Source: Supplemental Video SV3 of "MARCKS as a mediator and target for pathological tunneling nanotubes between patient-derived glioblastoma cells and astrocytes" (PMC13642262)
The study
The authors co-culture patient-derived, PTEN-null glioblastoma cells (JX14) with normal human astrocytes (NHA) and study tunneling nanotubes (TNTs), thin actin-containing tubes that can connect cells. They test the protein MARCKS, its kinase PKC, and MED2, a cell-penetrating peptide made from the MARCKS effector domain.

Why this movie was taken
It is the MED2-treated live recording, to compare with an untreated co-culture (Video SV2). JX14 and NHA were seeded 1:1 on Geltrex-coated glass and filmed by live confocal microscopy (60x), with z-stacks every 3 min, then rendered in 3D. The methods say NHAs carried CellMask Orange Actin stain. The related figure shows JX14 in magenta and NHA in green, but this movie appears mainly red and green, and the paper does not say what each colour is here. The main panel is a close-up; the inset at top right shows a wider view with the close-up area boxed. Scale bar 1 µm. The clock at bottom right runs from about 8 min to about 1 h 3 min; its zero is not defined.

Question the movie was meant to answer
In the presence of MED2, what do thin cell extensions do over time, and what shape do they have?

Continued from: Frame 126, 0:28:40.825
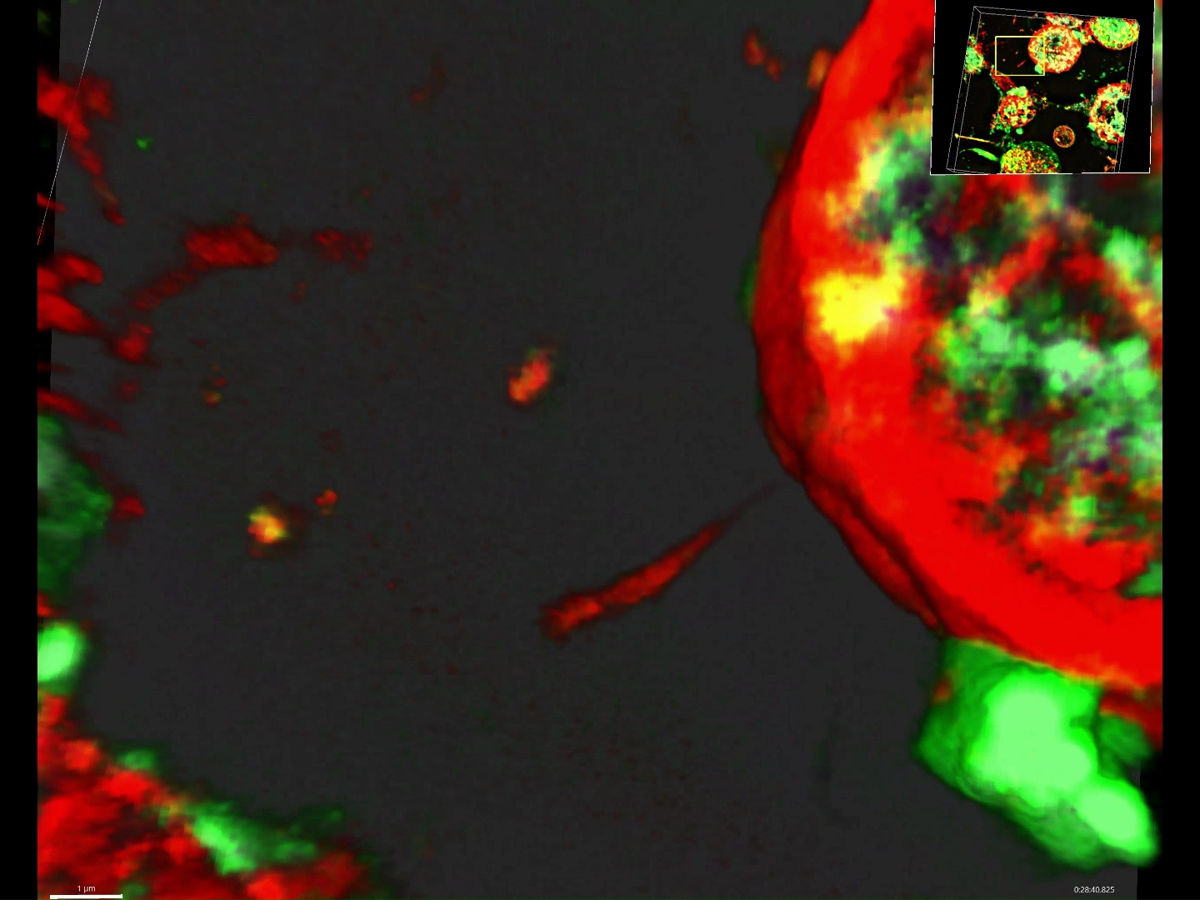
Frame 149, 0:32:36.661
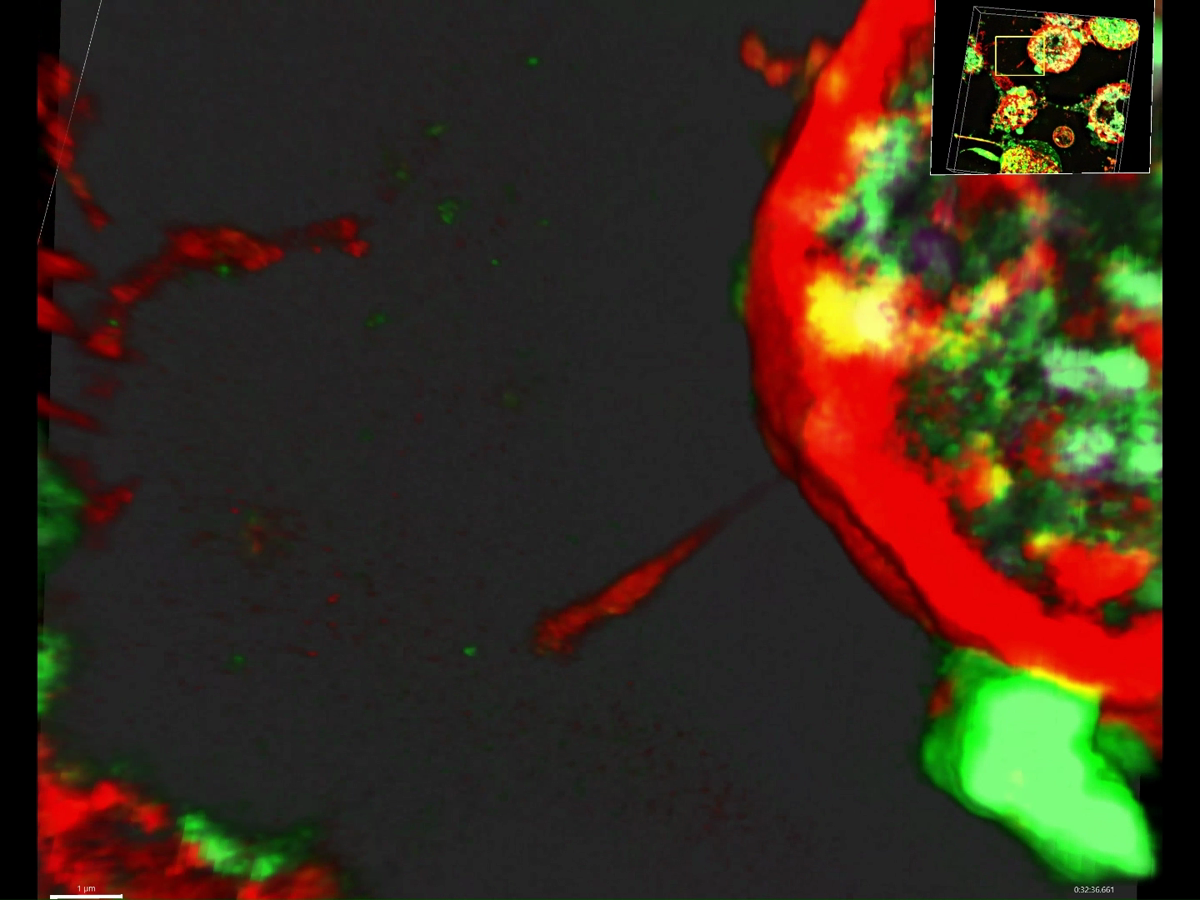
The cell holds its long process, and this volume shows how much that process has changed in 25 minutes. The interior pattern now closely matches that of the opening volume at 8 minutes, so the two can be compared at similar depth. The bright part of the process has shortened from about 3.7 to 2.8 µm, straightened, and swung by roughly 15° toward the body attached to the cell, while its thin base still leads to the cortex. This is genuine remodelling, perhaps slow actin loss with a tip that slides on the Geltrex. The tip is slightly broader and rougher than 4 minutes ago and still ends freely.

The lobed cluster that touched the tip at 8 minutes is absent at this depth, so it really left or broke up. By contrast, the dual-labelled bodies that have now almost vanished were also not seen in that opening volume and have probably just left the slab.

The knobby projection on the large cell's upper flank has become prominent. It stood there in the first volume and dimmed at intermediate depths, so it is a lasting structure rather than a new extension. The other cell's strand looks nearly continuous but still stops about 5 µm short of the large cell.

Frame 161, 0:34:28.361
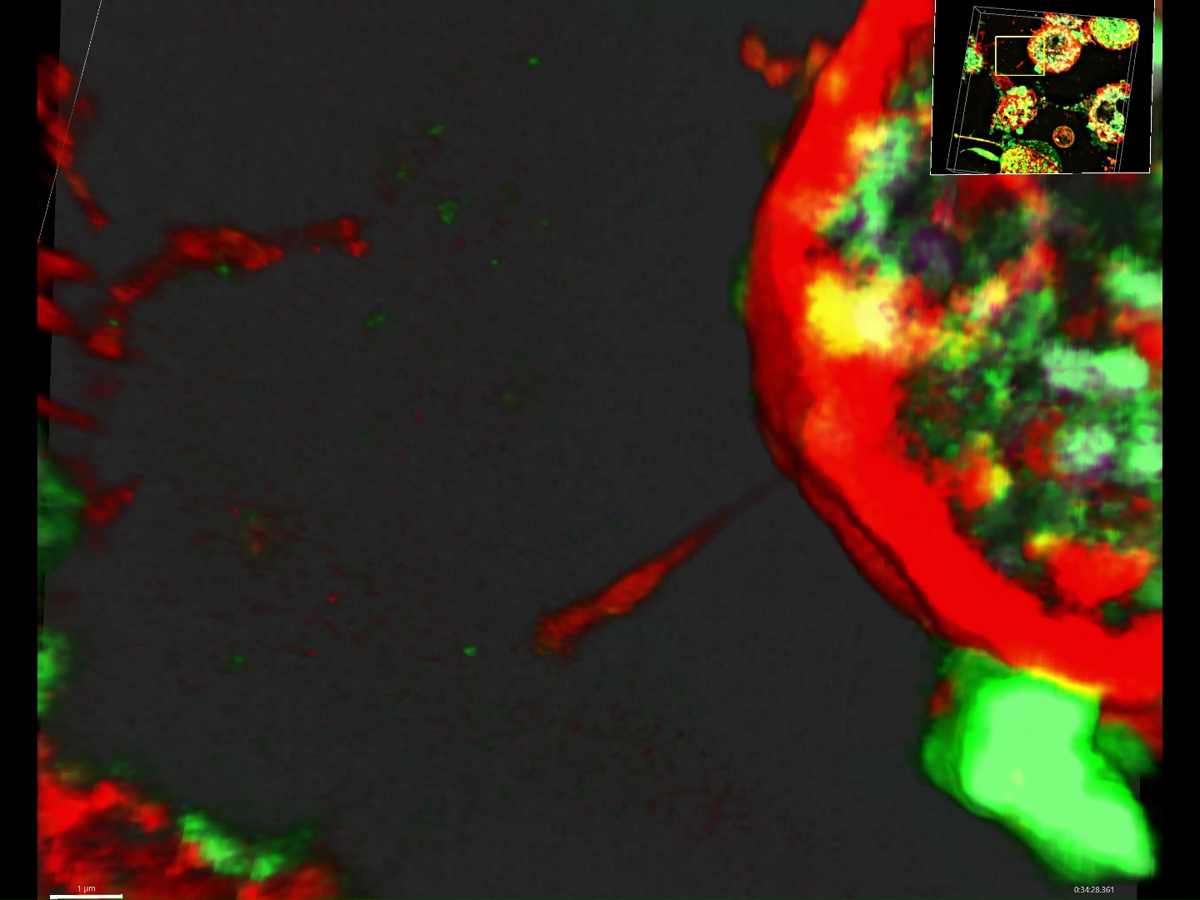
Neither cell visibly changed in these two minutes. The long process keeps its thin base, rough tip and length near 4 µm, still without a partner, and the other cell's strand and the knobby projection on the large cell's flank are also the same. Because even the internal compartments and the faint loose puncta repeat exactly, this is almost certainly the same volume still on display, as happened near 19 minutes.

The interval therefore adds no evidence that the process is stable, or that any compartment beside the cortex is tethered. Actin in the process may be turning over and organelles moving unseen. The next volume should show whether the process continues the slow swing it has made since about 20 minutes, and whether its thin base still reaches the cortex. MED2's effect is no clearer.

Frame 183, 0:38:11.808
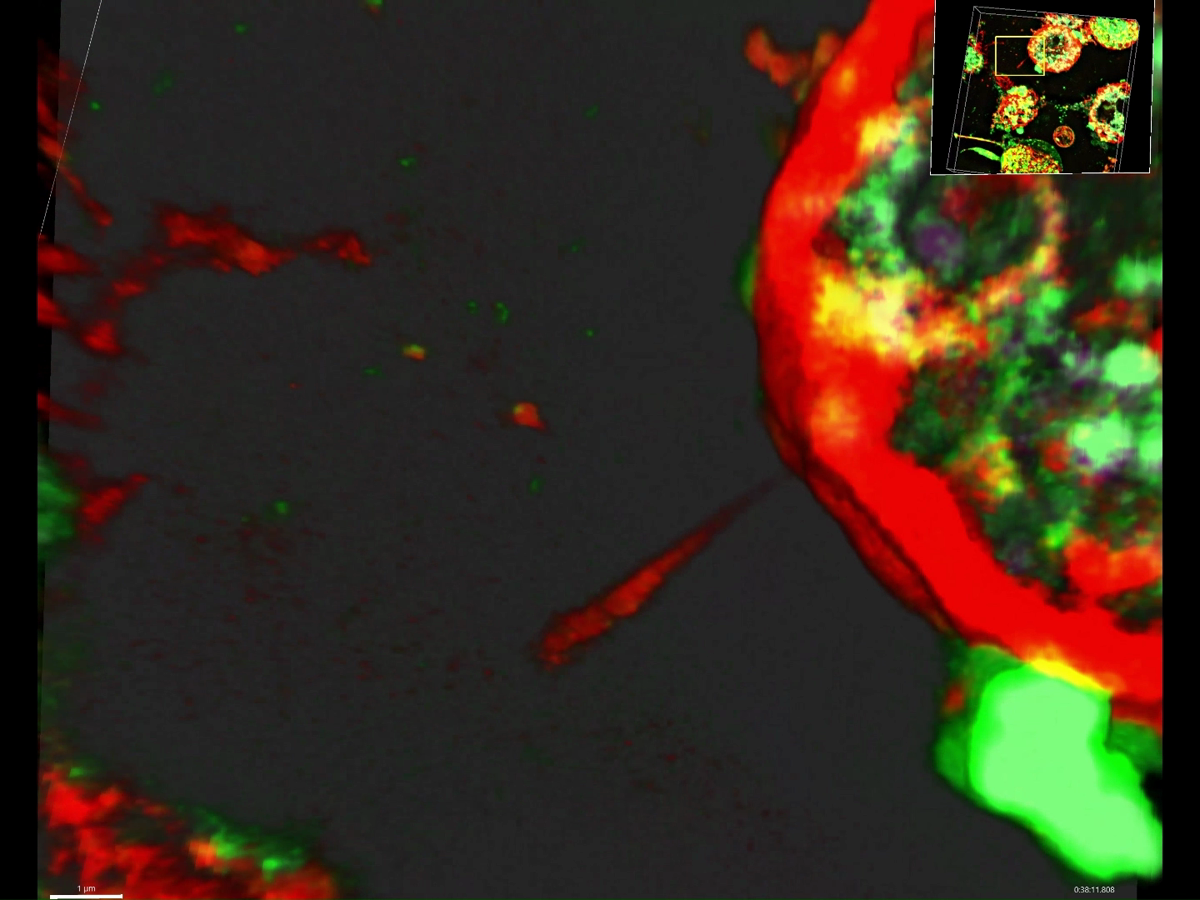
The cell keeps its long process, still swinging slowly, while its interior changes in appearance. The process remains about 4 µm long with a thin base reaching toward the cortex, ends freely, and has a slimmer tip and smoother outer half, probably as membrane or actin redistributes along it. Its tip has moved about 0.3 µm relative to the cell and the shaft has tilted by 2-3° more, so the tip is not fixed. It has lasted about 30 minutes, longer than many filopodia in other cells (PMC6689027), so a retraction fibre or a stabilised filopodium becomes more likely.

The knobby projection stays joined to the cortex without elongating, as expected of a lasting structure. The other cell's strand keeps its reach but fades near its base.

Inside, a round compartment about 2 µm wide gains a clearer rim, perhaps a vacuole, though a shift in depth could reveal it. The bright compartment beside the cortex keeps its place but becomes less compact. Two small bodies carrying both labels appear in the gap, away from the process, so they are not evidence of transport. MED2's effect remains untested here.

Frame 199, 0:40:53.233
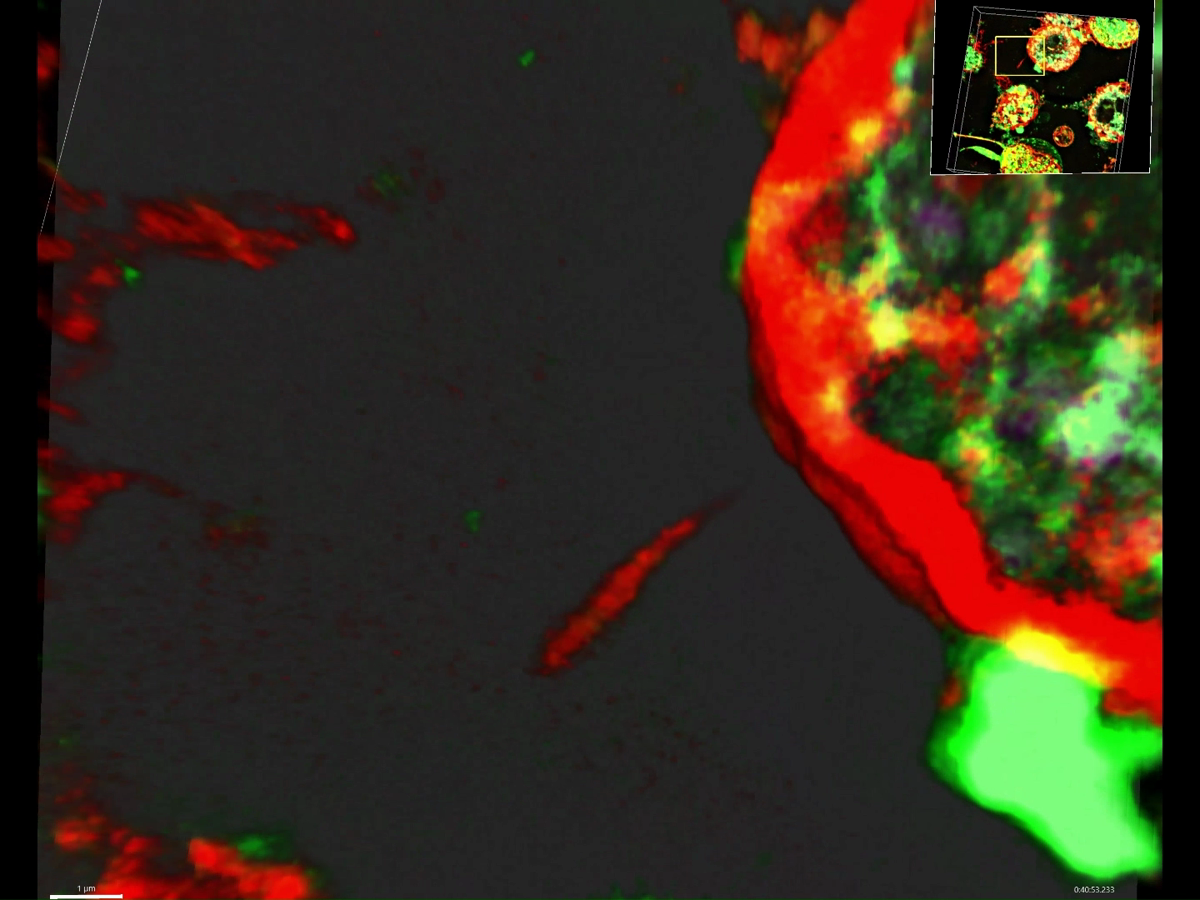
The long process weakens where it joins the cell, and it keeps swinging. The thin base has faded over roughly the last 0.8 µm before the cortex, leaving a smoother, spindle-shaped shaft. This tilts by about 7°, as the cell edge shifts slightly while the tip stays almost in place. The bright shaft itself has not shortened, remaining near 3 µm. The neck may have thinned below detection, left the imaged depth or broken. The swing is not evidence of a break, because the shaft has been turning since about 20 minutes with its neck still visible. Membrane and actin retained distally would suit a retraction fibre or a substrate-stuck filopodium detaching from its cell.

On the other cell, the strand keeps nearly its full reach but now looks like two or more parallel fibres, probably filaments or processes lying side by side. A lower protrusion gains a faint thread of about 1 µm, perhaps a new filopodium, ending far from the large cell.

The bright compartment beside the cortex shrinks sharply and more of the interior is exposed, so the slab has probably moved to a depth not seen before. Both dual-labelled bodies vanish, as loose or out-of-slab material would. MED2's role stays untested.

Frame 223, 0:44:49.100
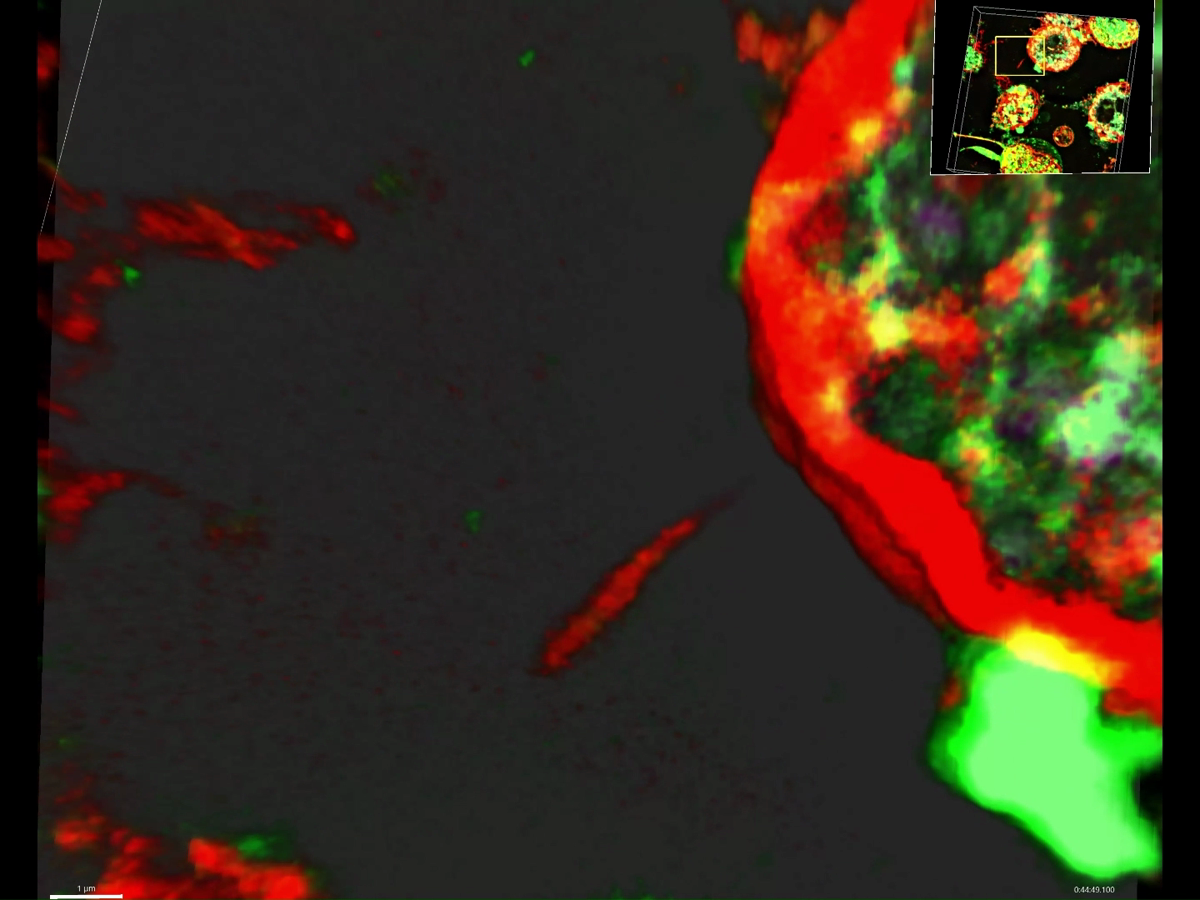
Neither cell visibly changed in these four minutes. The long process keeps its spindle shape, its tip position and its faded neck just short of the cortex. The other cell's parallel fibres and faint lower thread are also unaltered. Internal compartments and loose puncta repeat exactly too, so this is again most likely one volume held on screen. The interval cannot show whether the neck has broken, thinned or left the imaged depth, nor whether the tip is truly anchored.

The hold fits the spacing of about 4 minutes between volumes throughout this recording, so processes that grow and retract within that time, as many filopodia do in other cells (PMC6689027), would be missed entirely. If the neck has broken, the process should draw away from the cortex in later volumes. If it has only left view, the gap should stay near its present size. MED2's role remains untested here.

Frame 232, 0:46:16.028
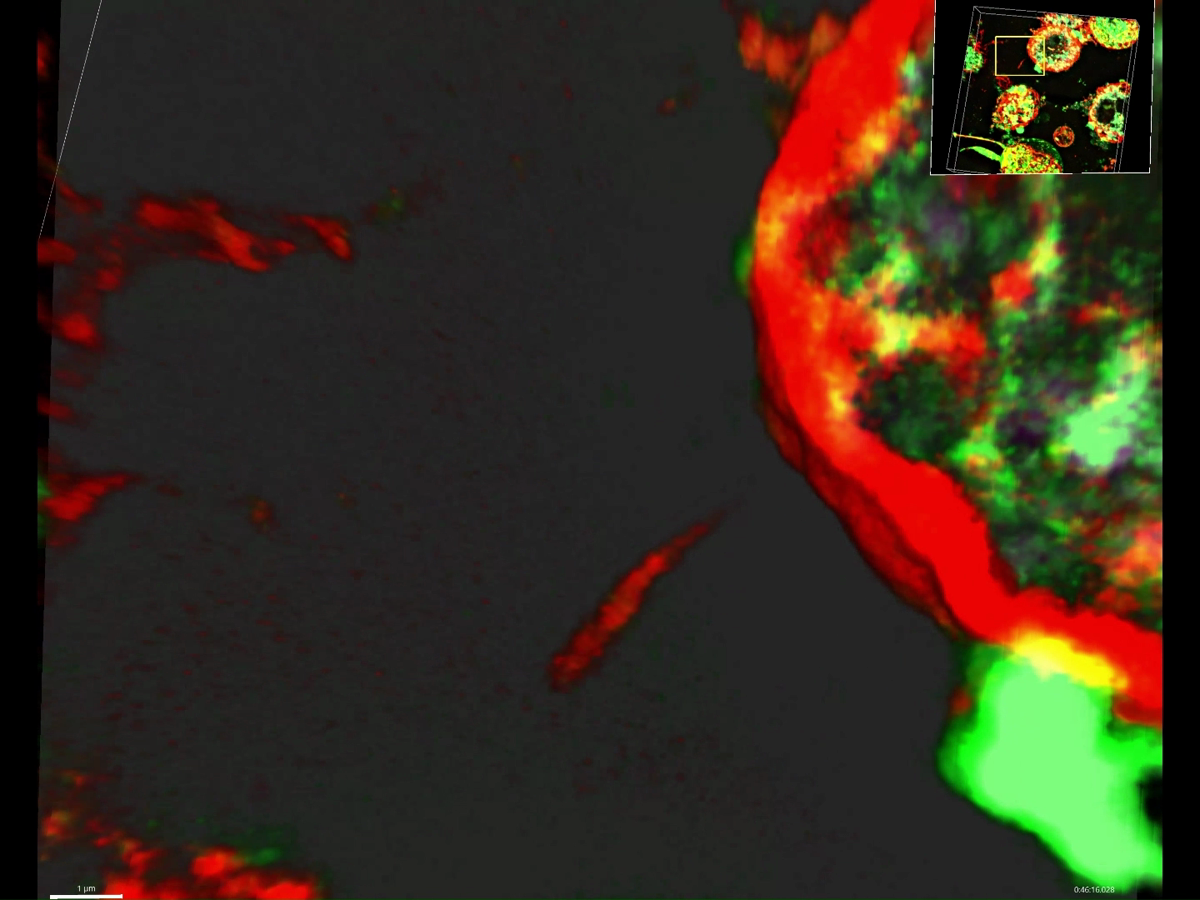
The cell and its long process move together, which gives no support for a broken neck. In one step between volumes, the cell edge and both ends of the process shift by about 0.1-0.2 µm in the same direction, while the other cell's material moves less. The shaft keeps its tilt and its length of about 3 µm, and the gap between its visible end and the cortex is unchanged at about 1.4 µm. A neck too thin to detect, or lying outside the slab, could still join them, though drift of the whole sample would look the same. The shaft is slightly dimmer and wavier, with focus or bleaching as possible reasons.

The other cell's strand is sparser with a clearer gap before its tip, and the faint lower thread has largely gone, suggesting brief extension and loss or a small depth change. Small puncta have vanished without touching the process. Inside, the round compartment's rim is more distinct again, so the vacuole probably persisted. MED2's role remains untested here.

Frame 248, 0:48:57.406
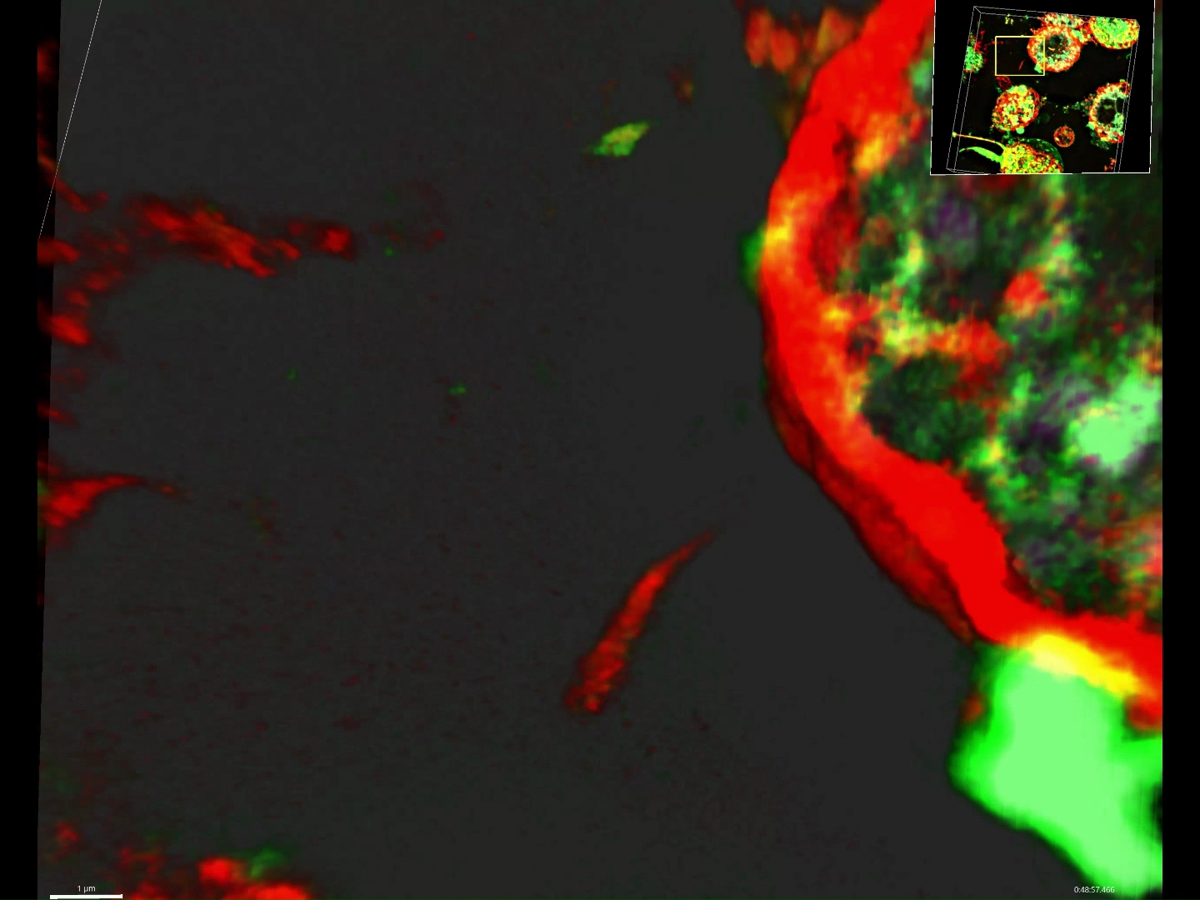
The long process resumes its swing and begins to draw away from its cell. Allowing for the cell's drift of about 0.1 µm, the tip moves about 0.4 µm and the shaft tilts by roughly 6°. The visible end nearest the cell moves less than 0.2 µm, and the gap to the cortex widens by 0.2-0.3 µm for the first time. The shaft stays close to 3 µm long, so it is not shrinking. The tip is therefore not firmly anchored. The swing alone would suit a process still hinged on a thin neck, as it was before 40 minutes. The widening gap favours a stretched or broken neck, though a tilted shaft in a slowly shifting slab could look similar. If it has separated, the remnant may be a stretch of actin-containing membrane held loosely to the Geltrex.

The other cell's lower protrusion regains a thread of about 1 µm, so that extension probably fluctuates. A dual-labelled body appears in the gap, well away from the process and probably loose. Inside, the round compartment keeps its place while smaller ones around it change. MED2's role remains untested here.

